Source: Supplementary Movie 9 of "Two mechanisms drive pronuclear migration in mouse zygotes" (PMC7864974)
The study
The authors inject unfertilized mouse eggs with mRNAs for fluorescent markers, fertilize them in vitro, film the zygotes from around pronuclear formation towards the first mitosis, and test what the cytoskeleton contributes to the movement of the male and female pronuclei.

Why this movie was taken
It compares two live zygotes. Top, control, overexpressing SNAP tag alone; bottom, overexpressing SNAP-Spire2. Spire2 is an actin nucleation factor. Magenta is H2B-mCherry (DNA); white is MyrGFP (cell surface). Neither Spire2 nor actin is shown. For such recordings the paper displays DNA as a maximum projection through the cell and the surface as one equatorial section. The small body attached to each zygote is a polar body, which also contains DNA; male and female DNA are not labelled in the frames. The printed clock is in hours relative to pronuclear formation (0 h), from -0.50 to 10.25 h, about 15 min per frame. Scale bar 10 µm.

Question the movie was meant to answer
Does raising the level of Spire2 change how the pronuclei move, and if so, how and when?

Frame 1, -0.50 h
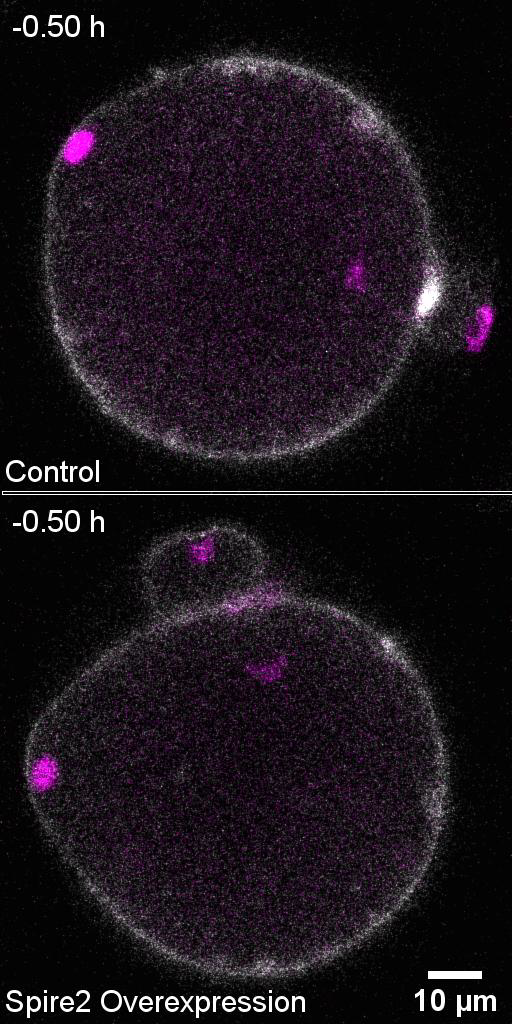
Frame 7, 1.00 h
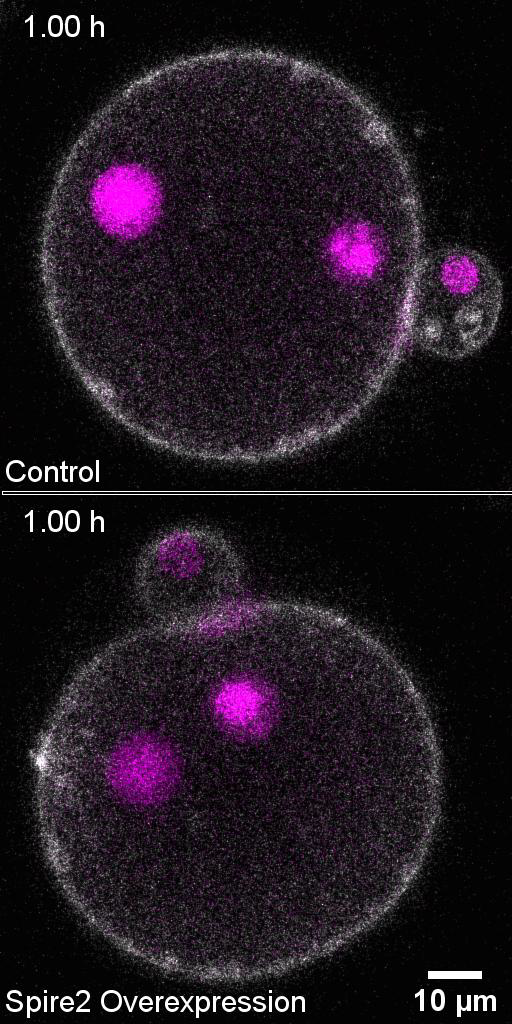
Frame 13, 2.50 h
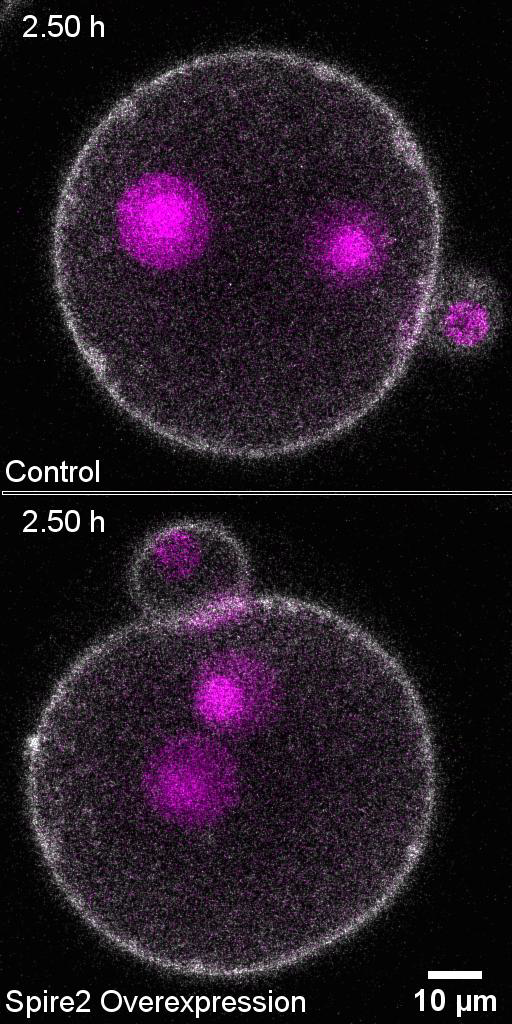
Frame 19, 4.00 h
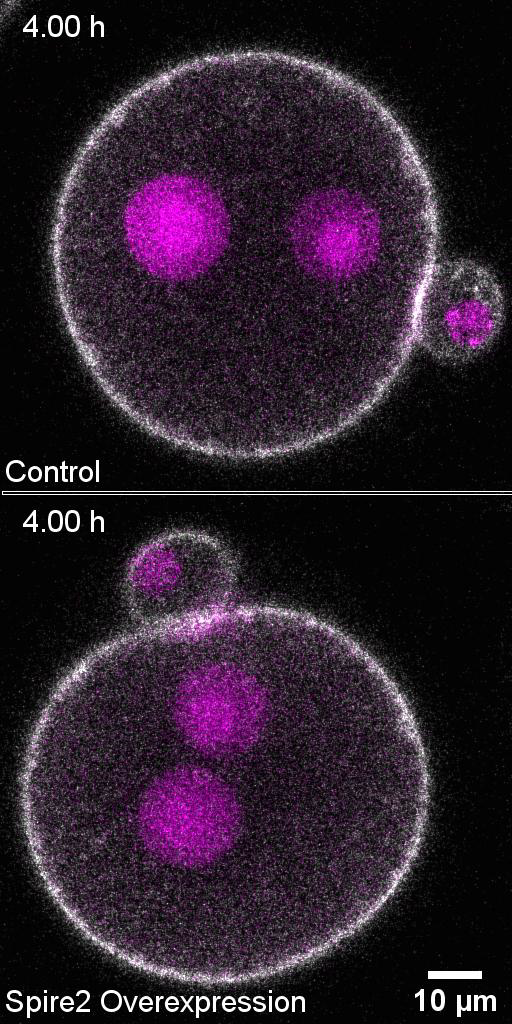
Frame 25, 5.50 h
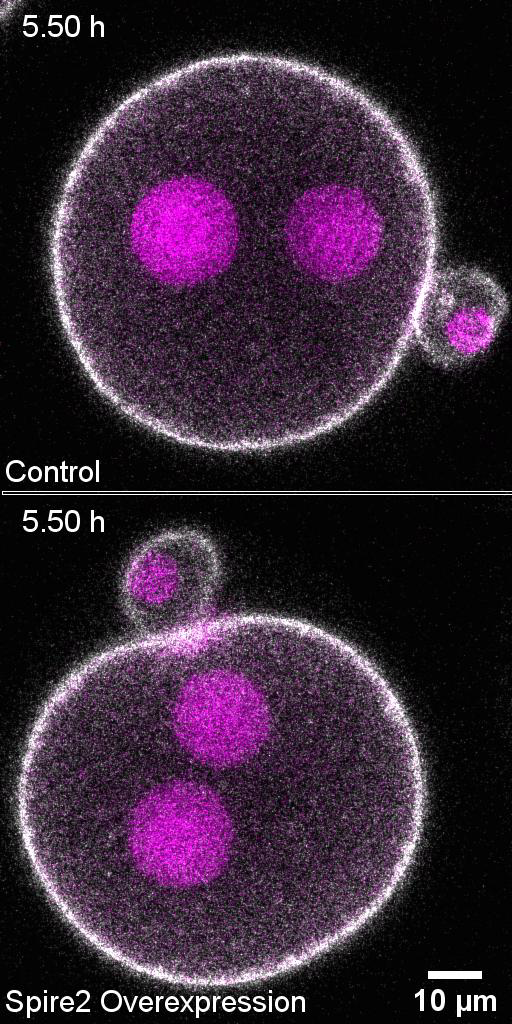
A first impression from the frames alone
Polar body is transiently two-lobed over a stretched DNA bar, then rounds up as the fertilization cone collapses. Seen: at -0.25 and 0.00 h the polar-body outline has a notch at its outer edge with a horizontally stretched H2B bar just beneath it. By 0.25 h the outline is a single smooth lobe and the DNA is becoming compact and round. The fertilization cone is large at -0.25 h, smaller at 0.00 h and nearly gone at 0.25 h. Inference: chromatin lying against a cortex can organise actin-rich protrusion and flanking contraction, so the polar body may be attempting an abortive furrow or bulging around its own chromatin. The near-simultaneous relaxation of both structures suggests one cell-cycle switch in chromatin-driven cortical activity acting in two compartments. The notes do not mention it.

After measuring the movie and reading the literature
One polar body is briefly notched, then rounds
In one mouse zygote of those filmed, the small discarded cell (polar body) has a dent over its DNA for about half an hour and becomes round in the same 15 minutes as the bulge over the sperm DNA flattens; what causes the dent was not tested.

The tests that would decide the cause, 3D imaging with actin, myosin and Ran reporters, cannot be run here. The notch is clear in one zygote and absent from the two other readable polar bodies near pronuclear formation. The claim is therefore narrow.

After fertilization a mouse egg discards half of its maternal chromatids in the second polar body, while the cortex over the sperm DNA bulges as the fertilization cone. The first reader saw that the Spire2 zygote's polar body is briefly two-lobed over a DNA bar, then rounds as the cone collapses.

What was seen holds. The traced outer membrane is dented by about 0.9 µm at -0.50 and -0.25 h and by 2.3 µm at 0 h; later frames give 0.14-0.58 µm. The body widens to 25 µm, then narrows to 17-20 µm. Its DNA goes from an aspect ratio of 3.5 to 1.1 by 0.50 h. The cone measures 6.2, 7.1, 4.9, 0.7, 0.4 µm over -0.50 to 0.50 h. Both pronuclei swell in the same frames.

The two shapes are not in lock step: the dent deepens while the cone shrinks, and they merely finish in the same 15-minute interval, to which the clock is aligned. In the control, polar-body DNA compacts while the cone persists to 0.25 h. One other zygote (Movie 2 DMSO) looks lobed at 0.75 h, after its DNA had rounded. These results speak against a simple shared switch acting on polar-body shape. Bar-to-round DNA is ordinary: it was measured in the main control, Movie 1 and Movie 2 DMSO, and Fig. 6g prints it.

A loose timing link through meiotic exit is likely (75%), and largely known: the cone is an abortive polar body extrusion that regresses by pronuclear formation (PMC2746308). The cause of the dent is open. Chromatin-driven actomyosin leads at about 40%, because a myosin ring is kept in the nascent polar body (PMC8448345). Passive flattening or blebbing is nearly as likely (35%). An abortive furrow is unlikely, since the dent slides over the DNA and the DNA never splits. Two overlapping bodies are unlikely but need a z-stack. Spire2 may contribute, but there is one cell per arm.

Fig. 5b prints the notched polar body without comment, and no text passage found discusses it. What remains new is one transient dent in one cell, cause untested.

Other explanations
1) Passive shape (about 35%): flattening against the zona, blebbing or relaxing after abscission. For: the body is wide and flat-topped when notched; 0 of 2 other readable bodies share the notch; Movie 2 DMSO is lobed at 0.75 h away from its DNA and Movie 15 nocodazole is irregular. Against: the cusp is sharp and vanishes as the DNA decondenses. The zona is not visible, so not excluded. 2) Abortive furrow in the polar body (about 10%). For: deepens to 2.3 µm over the DNA bar. Against: it moves about 4.5 µm relative to the DNA between frames 2 and 3, is shallow in a body 25 µm wide, the DNA never separates; the published midzone furrow is elsewhere. 3) Two overlapping polar bodies (about 10%). For: two lobes; debris-like patch at the junction; no z-stack. Against: one continuous outline, one DNA mass, no membrane between lobes. 4) Imaging artefact (<5%): three distinct frames, three blurs. Spire2 overexpression could modify any of these: the only notched cell is the Spire2 cell (1 per arm; control outline out of plane); its cone is also larger (7.1 vs 2.7 µm maximum). Cannot be judged.

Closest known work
Nearest: PMC2746308 (opened, passages): the fertilization cone is an abortive polar body extrusion and regresses by pronuclear formation. Same: cone and polar body as one chromatin-driven cortical process, and time of collapse. Left as new: only the transient outer dent of one polar body, cause untested. PMC8448345 (opened, passages): Ran/Cdc42 cortex, two protrusions and a RhoA furrow in anaphase II, myosin ring kept in the nascent second polar body, inner protrusion collapses. Differs: the invagination is over the central spindle, not the outer pole. PMC3179692 (opened, passages): cap protrusion with unilateral, then bilateral furrow. PMC8404465 (opened, passages): two maternal actin caps and a cone in the same egg (n=31); shared relaxation not in the passages read. PMC7864974 (source): prints the shape in Fig. 5b. PMC3690527 and PMC6168559 seen only as search hits.

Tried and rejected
First threshold outline of the polar body failed; replaced by ridge tracing. First Spire2 cone fit was caught by label text; replaced by a check. Movie 2 DMSO ridge values (19.9, 12.6, 1.7, 5.5, 3.3 px for frames 1-5) are not used: in frames 1-2 the trace jumped to an internal bright patch; the image shows no clear notch there, but does look lobed at frame 4 (0.75 h), which is counted against the reading. Polar-body DNA ratios of the main control after frame 5 in a check are box errors. Going against a simple switch: main-control polar-body DNA is already compact (1.85/1.78 at -0.25 h, 1.55/1.52 at 0 h, 1.22 at 0.25 h) while its cone lasts to 0.25 h (2.2, 2.3, 1.9, 2.7, then 0.6 µm at 0.50 h), and reads 1.34/1.5 again at 0.50 h; Movie 1 is not monotonic (3.65, 1.86, 1.83, 2.71, 1.76, 2.12, 1.07 from -1.00 to 0.50 h). Searches gave no direct report of a bilobed second polar body, which is weak evidence of absence.

